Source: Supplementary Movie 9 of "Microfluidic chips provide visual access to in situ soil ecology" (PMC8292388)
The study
The authors put natural soil against the open side of transparent silicone-and-glass chips, or bury the chips in the field, and watch which soil organisms, liquid and particles enter the tiny channels, about 7 µm high.

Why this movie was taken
It belongs to a laboratory set comparing chips first filled with air, water or malt medium. Here the chip started empty (air). Lawn soil from Lund, Sweden, was placed at the entry and kept moist with weekly water. A single diamond-shaped widening (140 µm across, with 10 µm wide channels at top and bottom) is shown as a sequence of bright-field images, without stain or fluorescent marker. The printed clock runs from 6 h to 36 d; spacing between images is not stated. The black scale bar has no printed length, but is probably 10 µm judging by the pore size.

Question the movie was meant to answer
What, if anything, changes inside an initially air-filled pore connected to soil over several weeks?

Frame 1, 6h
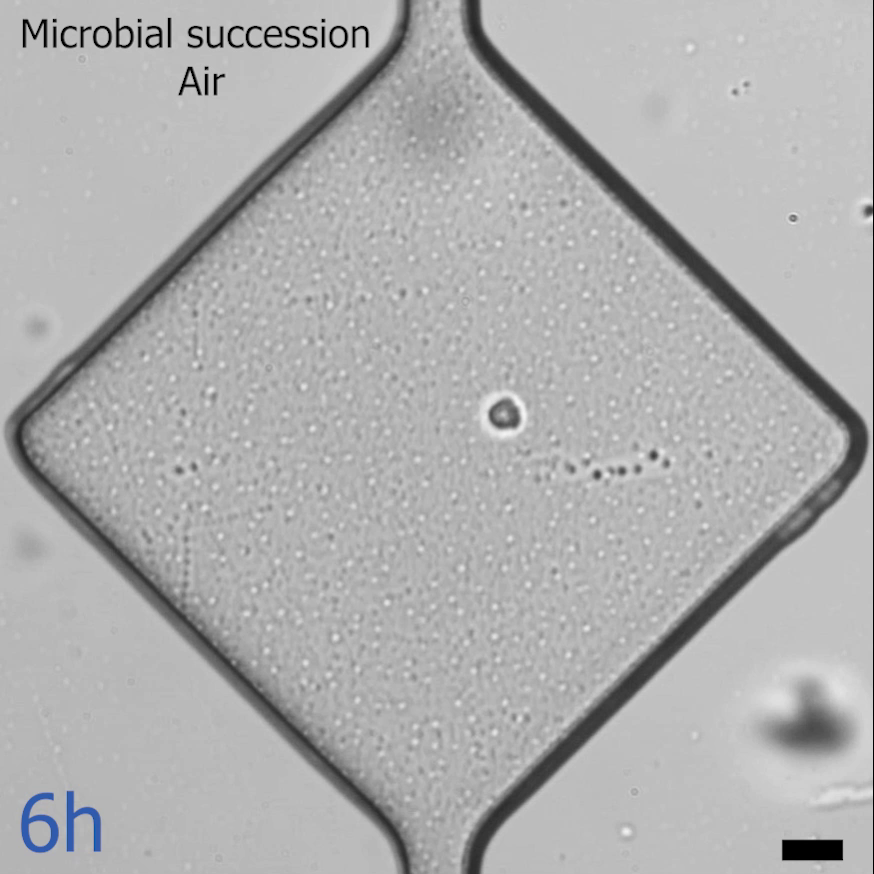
The system is a single artificial soil pore, a shallow chamber joined by narrow channels to the pore network and, through it, to moist lawn soil. In soil, water films decide who can travel: bacteria and protists need liquid to swim or glide, whereas fungal hyphae extend from their tips and can cross air gaps, feeding the tip from behind. Water vapour crosses air too, and may condense on the walls before any liquid front arrives. Starting the chip with air therefore asks whether a dry pore stays closed to life, or is wetted and then settled, and by whom.

At 6 h the pore appears still air-filled and uncolonised. Its broad, dark walls fit a strong refractive mismatch between silicone and air, and no meniscus crosses the chamber or either channel. Fine dots cover the chamber's interior but largely not the surrounding silicone; they are probably condensed microdroplets, since humid air from the soil would reach here first, although surface texture cannot be excluded from one image. The rounded body near the centre, several micrometres wide if the bar is 10 µm, and the short row of dark specks could be particles, droplets or a spore; nothing yet identifies them as living. No hypha or recognisable cell population is visible.

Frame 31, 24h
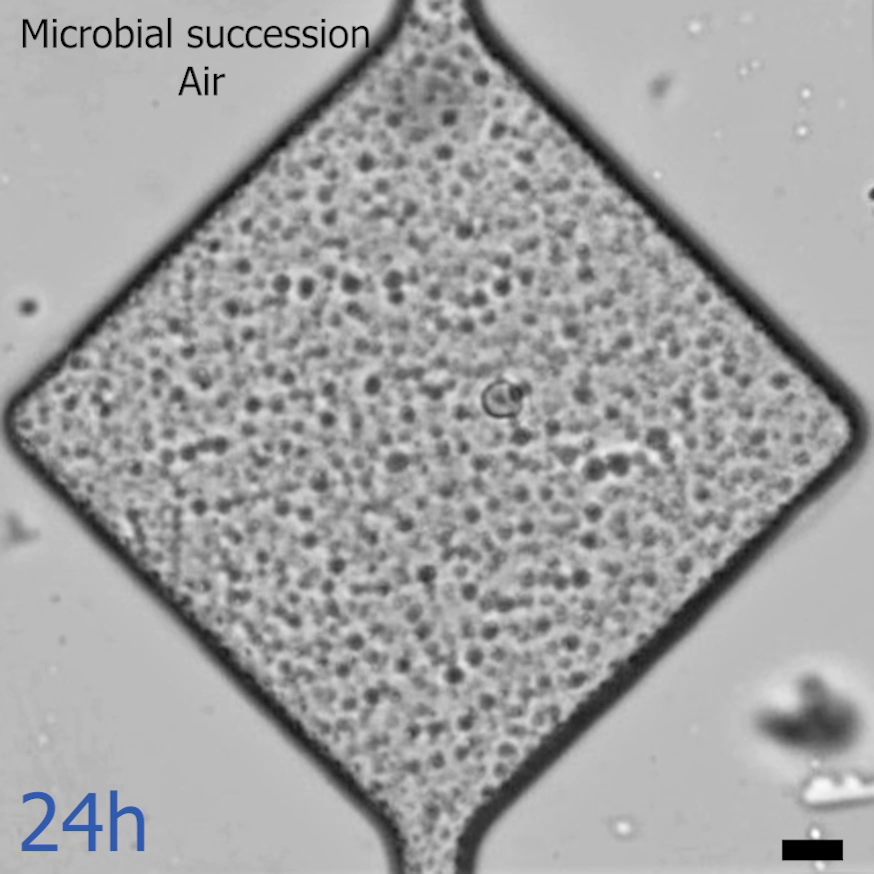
The pore is probably becoming humid and wet from the vapour phase, before any liquid front or visible organism arrives. By 24 h the fine dots have given way to fewer, larger round ones, many 2–3 µm across if the bar is 10 µm, spread throughout the chamber and into both channels. The short row of specks beside the central body is now a few bigger dots, as expected if droplets take up vapour and merge with their neighbours. This strengthens the condensation reading, although a changed focus probably exaggerates their contrast.

The dots could be mistaken for cocci, but bacteria spreading from the soil would more likely form patches or a gradient from an entry than cover every surface so evenly. Separate droplets give swimmers no continuous path, whereas moist air would suit an advancing hypha. No meniscus or hypha is visible. The central body stays in place and remains unidentified.

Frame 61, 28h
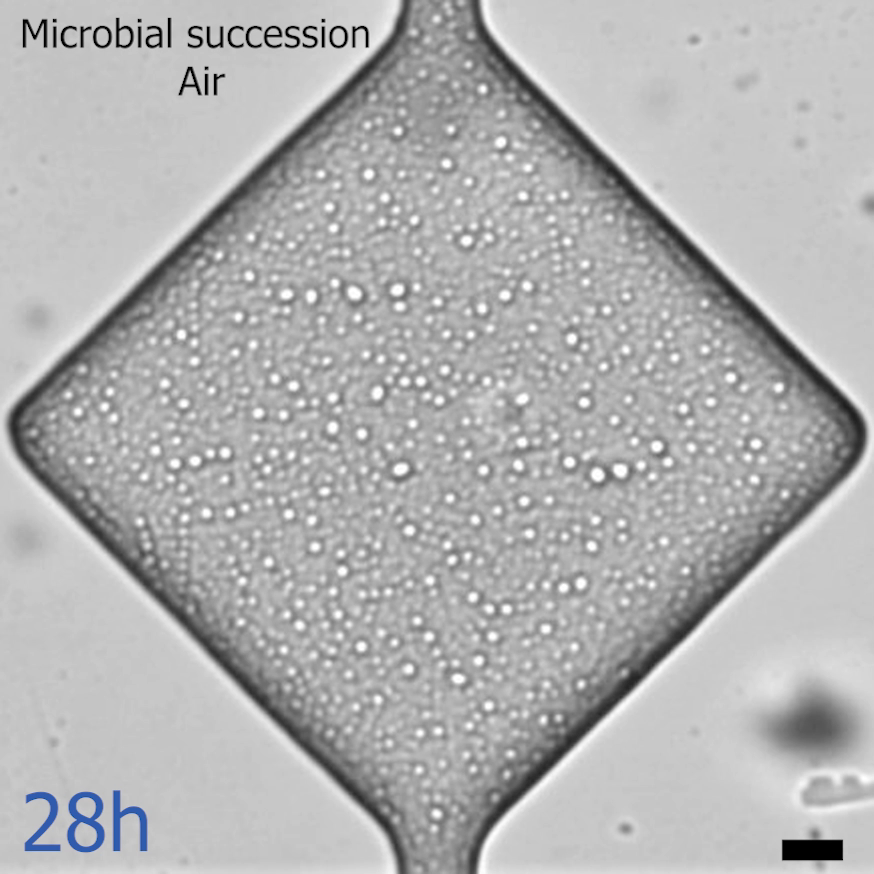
The pore probably stays humid and air-filled, with its condensed droplets pinned in place and no coloniser visible. Between 24 h and 28 h the larger dots keep the same arrangement, down to the short rows and neighbouring pairs. They now look bright instead of dark because the focus differs, as expected of tiny droplets acting as lenses. Real growth or shrinkage therefore cannot be judged over these four hours, and the coarsening I read at 24 h is less secure than I suggested.

The fixed pattern fits droplets held to a wall by surface tension and argues against swimming cells, though attached, dormant cells would also stay put. An arriving liquid front should have merged or erased the droplets, yet they remain separate into both channels and no meniscus appears, so swimmers probably still lack a continuous route. The central body has faded to a blur, perhaps because it lies at another depth; its identity and persistence are uncertain. No hypha is visible.

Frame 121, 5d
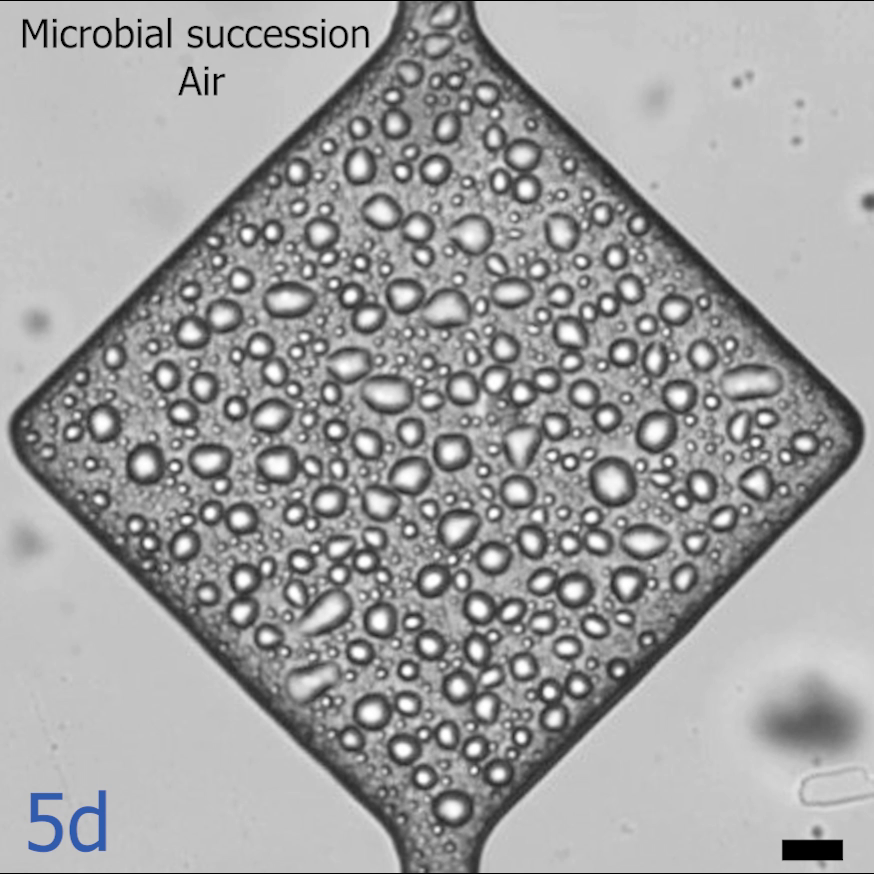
The pore is gaining water from vapour, and its droplets are now clearly growing and merging. At two days most still sat where they had at 28 h, but a neighbouring pair right of centre had fused into one elongated drop. By 5 d the pore holds fewer, larger drops, many 5–6 µm wide and some about 10 µm long, with small ones between them. Fusion all but rules out attached cells as the explanation for these dots and supports the coarsening I had doubted. Angular and teardrop outlines suggest that merged drops stay pinned where their edges catch on the wall.

In a pore about 7 µm high, the largest drops may soon bridge floor and ceiling, a step toward continuous liquid. For now they remain isolated, with air probably between them, so swimmers would still lack a route. No hypha or cell is recognisable. The central body left only a ragged, dark trace at two days, and by 5 d its place is a gap holding small droplets, with no outline of the body. It therefore probably lies at another depth than these droplets, and whether it is still there cannot be told.

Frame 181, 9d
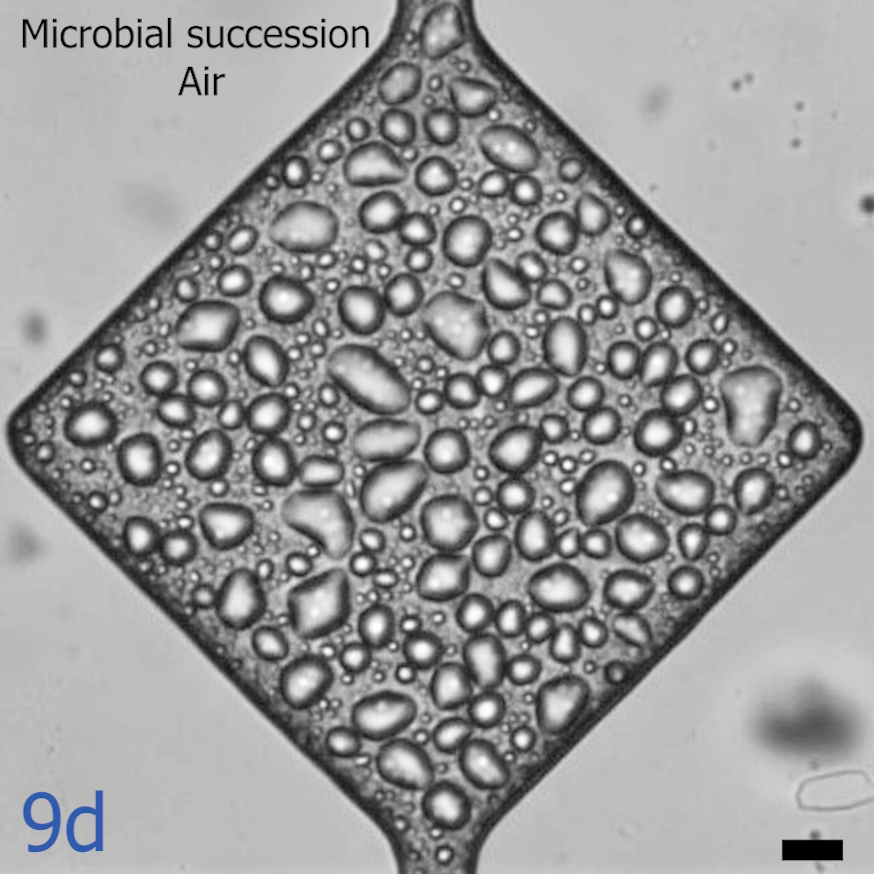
The pore took up water from vapour mainly before day 8, then paused. Between days 5 and 8 neighbours fused, and drops that kept their place became roughly a fifth wider; from day 8 to day 9 the same drops neither merged nor measurably widened. The larger ones are now commonly 8–10 µm across, the longest about 15 µm. Kidney- and diamond-shaped outlines persist over that last day, so wall pinning is probably stopping these drops from rounding up. Small droplets still occupy the gaps, perhaps newly condensed on surface that fusion cleared.

Several large drops contain tiny bright spots, a few of them recognisable in the same place on days 8 and 9. They could be trapped particles or stationary cells, but are more likely droplets on the opposite wall seen through the drop. If so, those drops do not bridge floor and ceiling there, despite their width. Their look agrees: in another initially air-filled chip of this study, drops spanning the pore turn into clear discs with broad dark rims, whereas the drops here stay grey caps with thinner outlines.

The drops have moved closer together without joining into a continuous film, so swimmers probably still have no route through. No hypha or recognisable cell is visible.

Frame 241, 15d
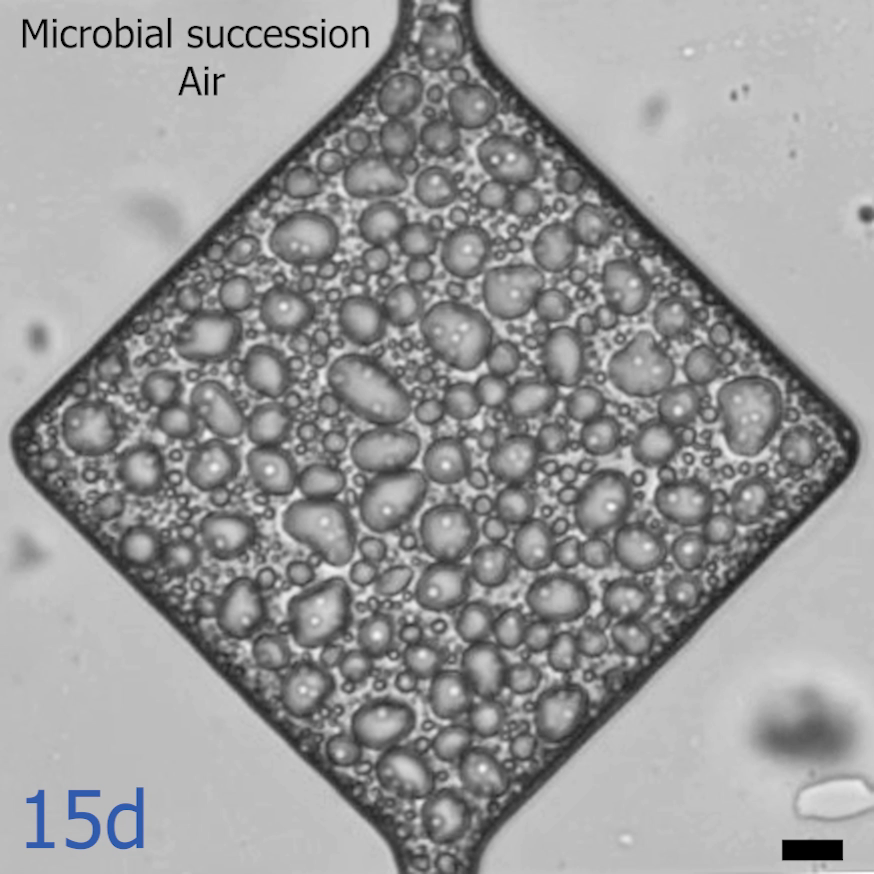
The pore draws water from the humid air again, and after a quiet spell its drops have resumed merging. Between days 9 and 12 the drops kept their places and shapes and widened by only about 2%, little enough for focus to mimic. By day 15, several neighbours right of centre have fused into one scalloped drop, and pairs above centre and toward the left corner have joined. The kidney-shaped drops have partly filled their hollows, so pinned edges do give way as volume rises. Small droplets crowd the remaining gaps, probably through fresh condensation, although sharper focus on them exaggerates their number.

The bright spots inside many drops mostly keep their positions from day 12 to day 15, which argues against swimming cells and still fits droplets on the opposite wall; attached cells are not excluded. No drop has become a clear, dark-rimmed disc, so none appears to span the pore from floor to ceiling.

Boundaries still separate the drops, so swimmers probably lack a continuous path. Condensate probably also carries few nutrients. No hypha has appeared, even though hyphae could cross these air gaps.

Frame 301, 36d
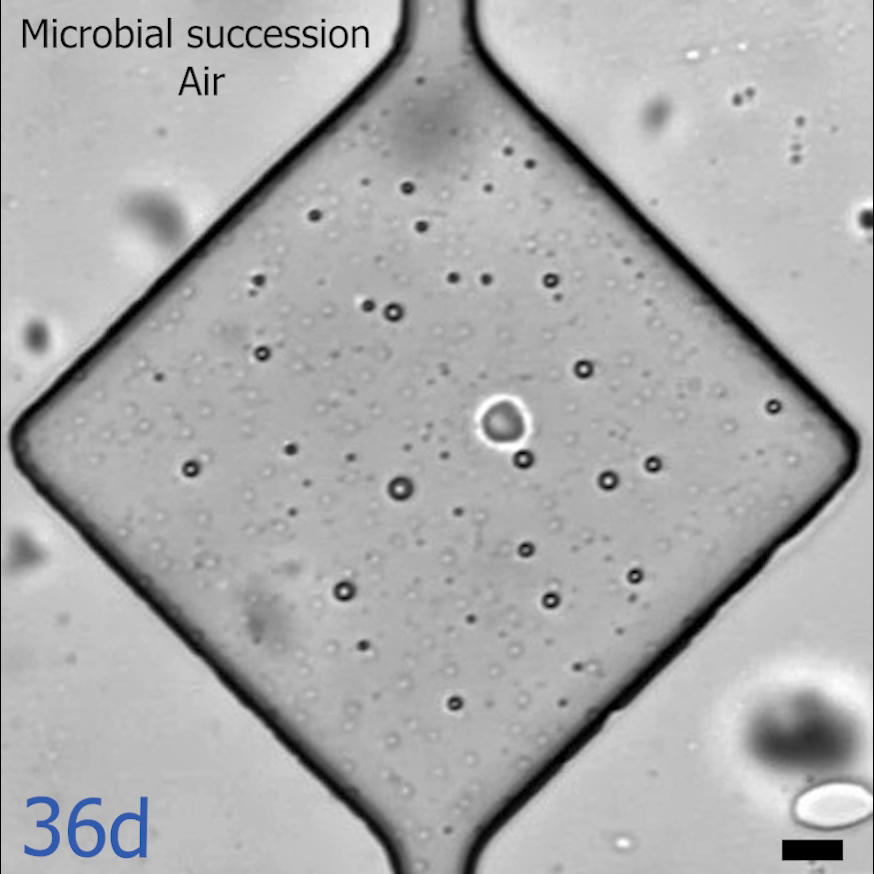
The pore has lost its droplets and is dry again, with air inside. Up to day 22 the drops still fused: neighbours below and right of centre joined into teardrop-shaped drops about 15 µm long, yet none looked like a drop spanning floor to ceiling. By day 36 all large drops are gone, leaving a clear chamber with scattered dots, mostly 1–3 µm and the largest about 4 µm wide. Its walls are as broad and dark as in the air-filled pore at 6 h; in other pores of this study, walls against water thin to a faint line. Water therefore evaporated or drained, most likely after the soil side became drier. Whether liquid first filled the pore during the two unseen weeks cannot be told.

The body near the centre is visible again in its original place, with no germ tube, so it is probably an attached particle or dormant spore. The ringed dots are probably small or fresh droplets, although attached cells remain possible. One side wall looks uneven, perhaps from residual water or deposit along its edge; another initially air-filled pore of this study shows similar ragged, dark walls after it dried. No recognisable hypha or cell colony is present at 36 days.

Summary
This pore is an empty microhabitat that exchanges water vapour with moist soil. Its water layout would decide who could enter: swimmers need connected liquid, and on rough model surfaces bacterial dispersal practically stops once films become thin and disconnected (PMC4725831), whereas hyphae in general can cross air. At 6 h fine dots, probably condensate, already covered the chamber. Through 24–28 h they appeared as larger separate droplets, although focus affected their apparent size. From two days neighbouring droplets visibly fused, and by 5 d many were 5–6 µm wide. Fusion shows that most were liquid rather than cells. Drops that kept their place widened by about a fifth between days 5 and 8, hardly changed from day 8 to 12, then merged again until day 22, while their pinned outlines relaxed only slowly. They stayed separate, and none took on the clear, dark-rimmed look of a drop spanning floor to ceiling, so swimmers probably had no continuous route across the chamber in any image. By day 36 the large drops had gone and the walls again looked as they do against air: the pore had dried or drained. No hypha, moving cell or colony was recognisable in any frame, and the central body occupied the same place at the start and end.

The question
The movie answers partly. It shows clearly that the pore's water changed: droplets enlarged and fused between 28 h and 5 d, continued to merge through days 15–22, and were lost by day 36, leaving air. It shows no recognisable colonisation, despite its title of microbial succession. That negative is weaker. Small attached bacteria could resemble droplets, large drops could hide cells, and visitors between images would be missed, including during a brief flooding between days 22 and 36. Other initially air-filled pores of the study, probably from its third experiment, behaved differently: there drops spanned the pore and liquid filled much of it by day 10–12. In one, hyphae were present by day 10; in another, nematodes by day 28. Arrival of connected liquid is therefore a plausible gate for most settlers, but these are single unstained pores, and distance from soil or chance could also have kept organisms out here.

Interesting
The rounded body near the centre occupies almost the same place at 6 h and 36 d, and looks slightly larger at the end. It could be a dormant spore or cyst that has taken up water, or simply a particle at a different focus. My confidence that it is alive is low. Focus stacks, a chitin or nucleic-acid stain, and added nutrients to trigger germination would test this.

One lower wall looks irregular near the side corner at 6 h and along a longer stretch at 36 d. Another pore that had been wet and then dried shows ragged, dark walls too, so water or deposit held along the edges is possible and could give bacteria a route around an air-filled centre. Moulding defects remain plausible. Fluorescent dye and motile bacteria would distinguish them.

The ringed dots at 36 d may be places where salts, organic residues or attached cells hold water. In other work, microdroplets persist on drying surfaces because dissolved salts take up moisture and because cells pin the liquid (PMC8076497). Here the dots do not sit on the sites of the earlier droplets more often than chance, so fresh droplets or residue left by later drying are equally possible. Drying and rewetting the pore, then staining DNA, would show whether the same sites refill and whether any hold cells.

